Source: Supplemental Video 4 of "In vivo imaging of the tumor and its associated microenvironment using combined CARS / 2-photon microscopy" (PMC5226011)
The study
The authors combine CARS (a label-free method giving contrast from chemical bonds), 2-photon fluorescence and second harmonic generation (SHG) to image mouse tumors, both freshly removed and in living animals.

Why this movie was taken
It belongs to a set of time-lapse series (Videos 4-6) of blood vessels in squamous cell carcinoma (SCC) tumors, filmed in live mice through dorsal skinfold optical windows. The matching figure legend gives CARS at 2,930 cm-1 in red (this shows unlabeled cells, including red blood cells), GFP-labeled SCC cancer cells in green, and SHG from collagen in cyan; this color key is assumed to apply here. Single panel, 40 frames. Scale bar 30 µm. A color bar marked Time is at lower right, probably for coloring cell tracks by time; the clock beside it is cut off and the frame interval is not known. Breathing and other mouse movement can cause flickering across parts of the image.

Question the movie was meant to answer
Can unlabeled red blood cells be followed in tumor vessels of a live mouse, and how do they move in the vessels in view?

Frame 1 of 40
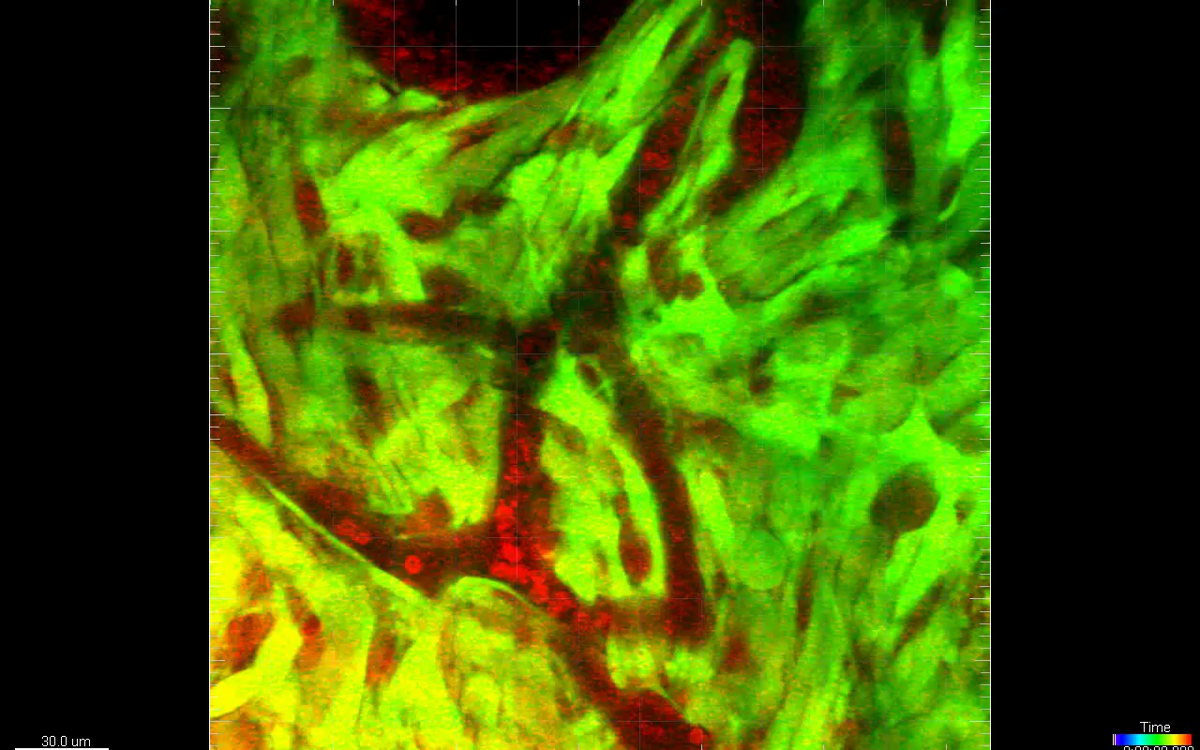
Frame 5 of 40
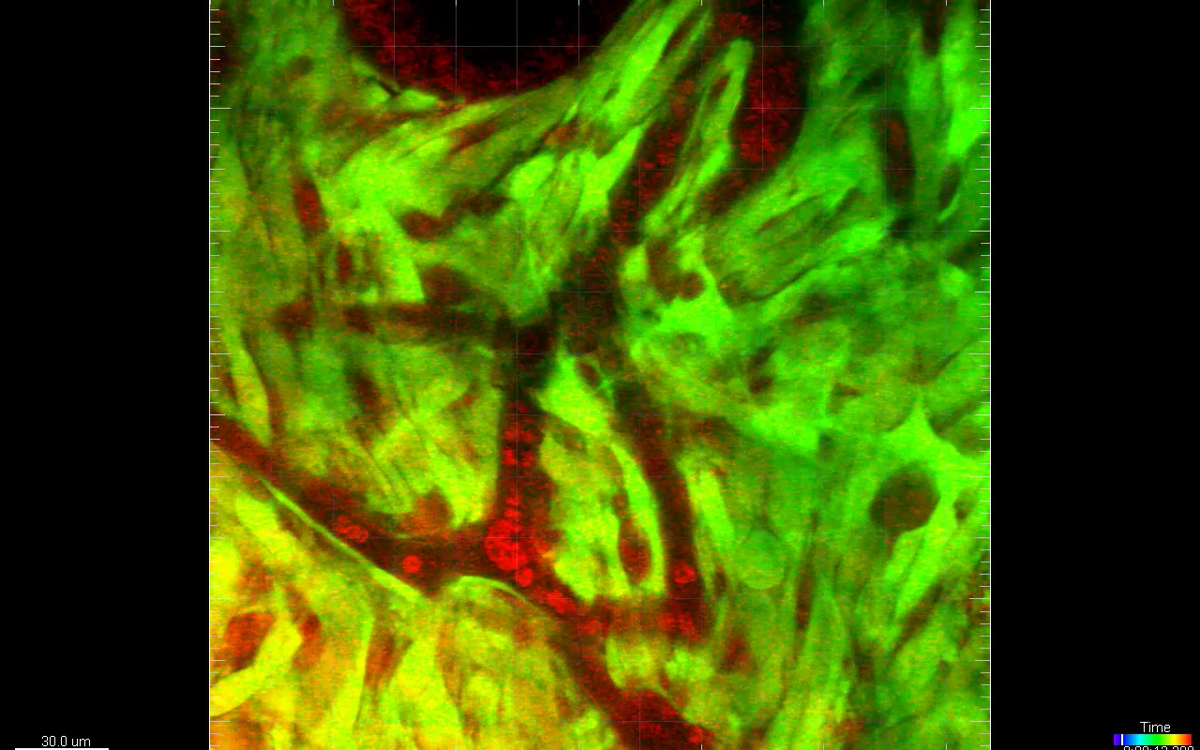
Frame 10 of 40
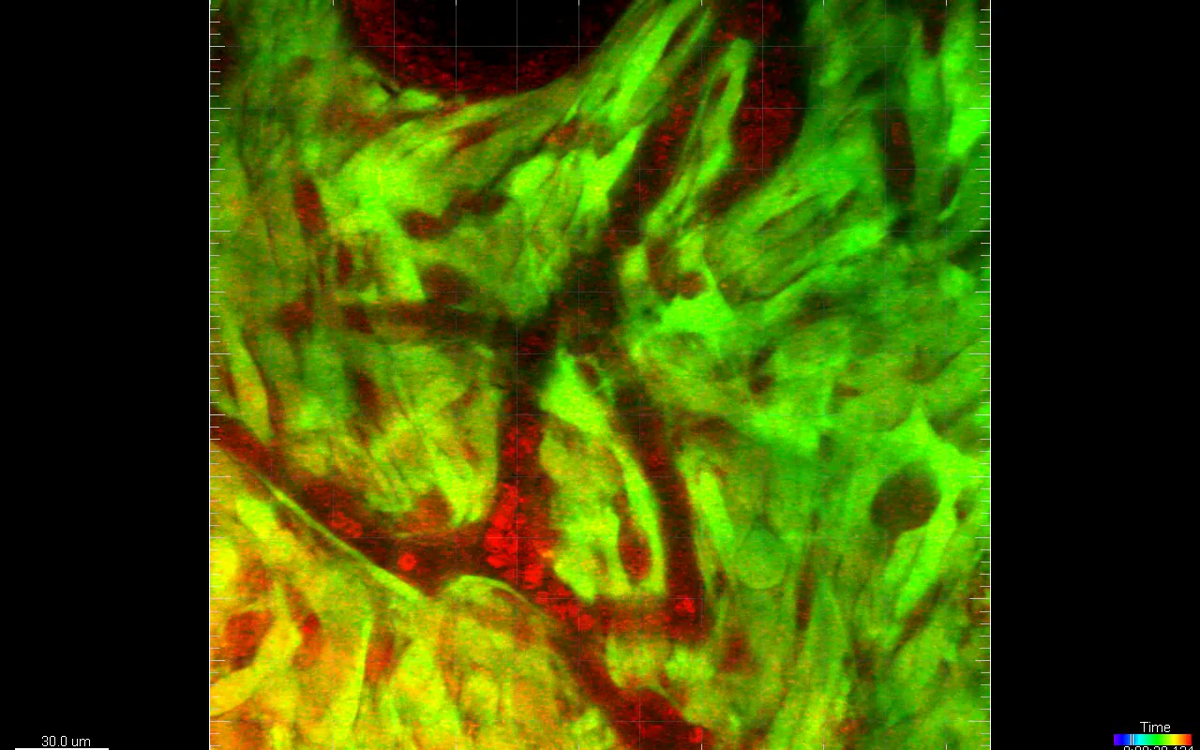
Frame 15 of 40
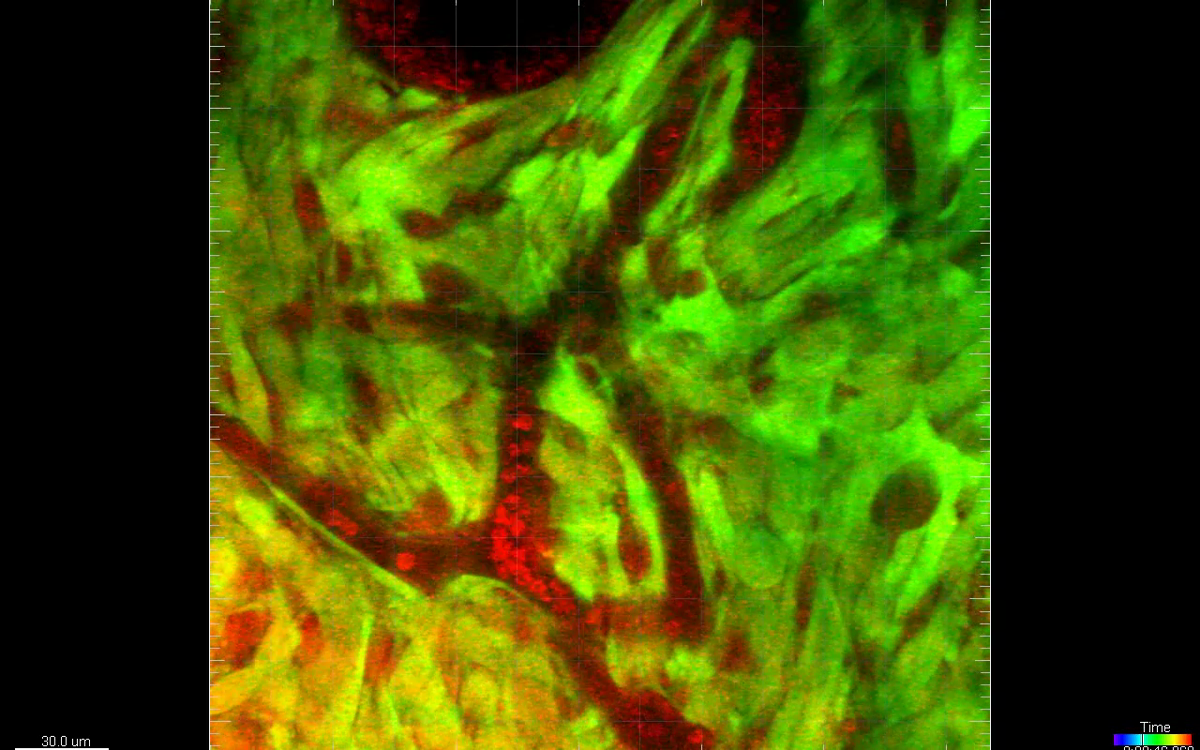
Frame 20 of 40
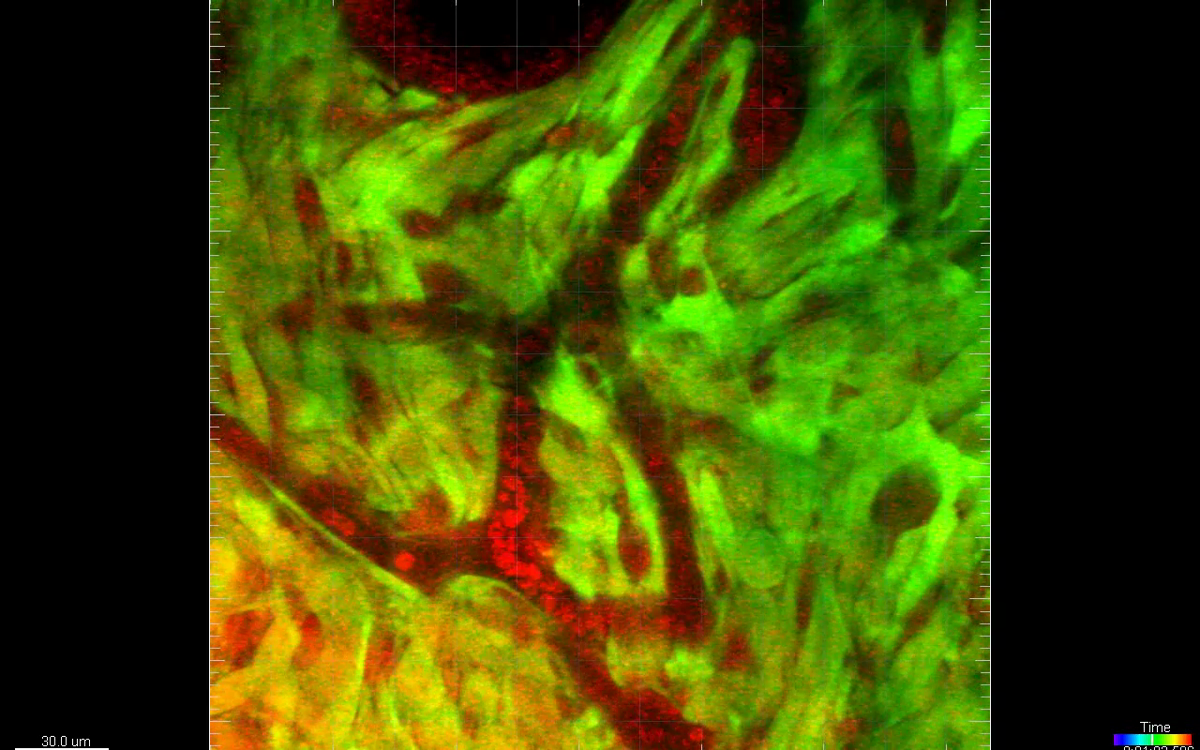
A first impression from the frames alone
Flow split between two apparently parallel vessels drifts during the movie, which one shared pressure cannot explain. From the notes' measurements, the central path runs at about 2.3 µm/s while a right-hand cell drifts at about 1 µm/s early on (ratio about 2). In frames 25-30 the central path reaches 2.4-2.6 µm/s while the right-hand cell slows to about 0.5 µm/s (about 5). At the end the values are about 1.9 and under 0.4 µm/s (again about 5). Two unbranched vessels joining the same two nodes see the same pressure drop, so a common pressure change should move both speeds in the same direction. Inference: resistance is rising in the right-hand vessel, or it has a hidden side branch, or its top does not join the same node. The right-hand speeds come from one or two cells, which could lie near the wall and underestimate mean flow. This weakens the notes' shared-pressure explanation as the whole account.

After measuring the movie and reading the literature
Two neighbouring tumour vessels change speed in opposite directions
In one live mouse tumour, red blood cells in one small vessel ran about 2.5 times as fast as those in the vessel beside it early in a two-minute recording and about 5 times as fast late in it, judged from only five cells in the slower vessel.

The limits first. This is one movie and one vessel pair, with five trackable cells in the slower vessel. Volume flow, depth connections and simultaneous line scans are unavailable, and no test allowing for linkage between successive frames was run.

A feeding vessel leads to a dark, out-of-focus branch point. Below it lie a cell-rich central path and a sparsely filled right-hand vessel. Central cells continue along a horizontal limb to the lower right corner, where right-hand cells also arrive. A shared lower end is thus supported; a shared upper node is not verified.

The reported ratio change is found again. With 3.347 s per frame from the cut-off clock, central speed was 1.56, 1.78 and 2.02 um/s in successive thirds and right-hand speed 0.58, 0.71 and 0.37; the ratio was 2.7, 2.5 and 5.5. This is a step after about frame 22, not a steady drift. Both speeds rose from the first to the second third, and both fell at the end together with the feeding vessel. They clearly moved in opposite directions in one transition only. Shared pressure changes may therefore be present too, but cannot by themselves alter the ratio of two fixed parallel resistances.

Right-hand cells also slow on approaching the corner, so single tracks exaggerate the time effect. At matched places, later cells were slower in 2 of 3 stretches (0.66, 0.41, 0.37; and 0.76, 0.40, 0.28); the third barely changed (0.55, 0.50). Without using these cells, the feeding/central ratio fell 1.67, 1.51, 1.15 (p=0.011), but feeding speed has wide intervals, and the limb in series with the central path rose only about 10%. I put a true redistribution here at about 70%.

The cause is untested. Visible widths varied by at most 0.7 um, which rules out a large uniform narrowing but not about 25% in resistance or an unseen constriction. More bright cells sat in the right vessel late, favouring uneven red-cell loading; yet the central path held more cells when faster, which speaks against a simple version. A hidden branch or an imaging effect remains possible. 'Resistance rising in the right-hand vessel' is one option among several.

Video 6's two branches gave ratios of 1.0, 1.25 and 1.0: no lasting change, 0 of 1 repeats.

Fig. 5b already plots this field's fast and slow branches as averages, about 1.6 and 0.6. Opposed branch velocities are described in simulated brain capillaries (PMC6750893). What is left is a single, modest in vivo tumour example.

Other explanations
1. Few cells at different depth or radius (20-25%). For: 5 cells, only cell 1 and faint C before frame 20. Against: matched-place slowing in 2 of 3 stretches; limited radial freedom of a 6 um cell in an 11 um lumen (inference); feeding/central ratio does not use right-hand cells, though its own intervals are wide.

2. Position-dependent slowing (explains part; about 10% as the whole). For: 28% per 50 px, and the upstream stretch shows little time change (0.55 to 0.50). Against: C, B, A fall 0.66, 0.41, 0.37 at one stretch.

3. Hidden branch or different upper node (30%, can coexist). Node is dark and out of focus. Visible side arms are nearly still; the upper-left arm gave no measurable motion, which does not exclude fast or plasma-only flow.

4. Imaging-induced change (10%). The paper cites flow stopping after 60 s of continuous imaging elsewhere, but reports no visible damage at its own settings.

5. Narrowing (10-15%). Visible widths vary by at most 0.7 um, and the right vessel if anything widens (10.3 to 11.0 um at one stretch). But 0.7 of 11 um is about 25% in resistance by the fourth-power law, so small changes and a local out-of-plane constriction are not excluded; a uniform narrowing large enough to double resistance (about 2 um) would have been seen.

6. Shared pressure change: cannot alone change the ratio, but likely contributes, since feeding, central and right speeds all fall at the end.

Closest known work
Nearest: PMC6750893 (opened): negative correlation between the two outflow velocities at a diverging capillary bifurcation, from alternating red-cell distribution. Same pattern; there simulated brain capillaries, with in vivo data time-averaged. Left as new: one in vivo tumour example, cause untested.
PMC9270315 (opened): model of redundant vessels and red-cell splitting giving oscillations, proposed for tumours; no such recording.
PMC7793090 (opened): review; window-chamber tumour red-cell flux fluctuates at 2-3 cycles per hour. Same setting, slower, not a paired shift.
PMC7668105 (opened): red-cell splitting in tumour networks; mechanism of flux fluctuations called unclear.
PMC5747476 (opened): each cell in a narrow vessel raises its resistance (zebrafish).
PMC7571285, PMC5114676 (abstracts only): in vitro partitioning.

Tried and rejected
Single-cell slowdown alone as proof of a time change: rejected, cells slow with position; replaced by position matching. Aliasing: lag-2 speeds agree. Drift: under 1 px. Lower central cell load freeing the central path: occupancy goes the wrong way. Leak through visible side arms: nearly still. 'Steady drift': withdrawn, the ratio steps up after about frame 22. 'Steady width excludes a resistance change': withdrawn, 0.7 um could mean about 25%. First Video 5/6 script gave no output; rerun in a check. The frame interval is inferred from cut-off digits.

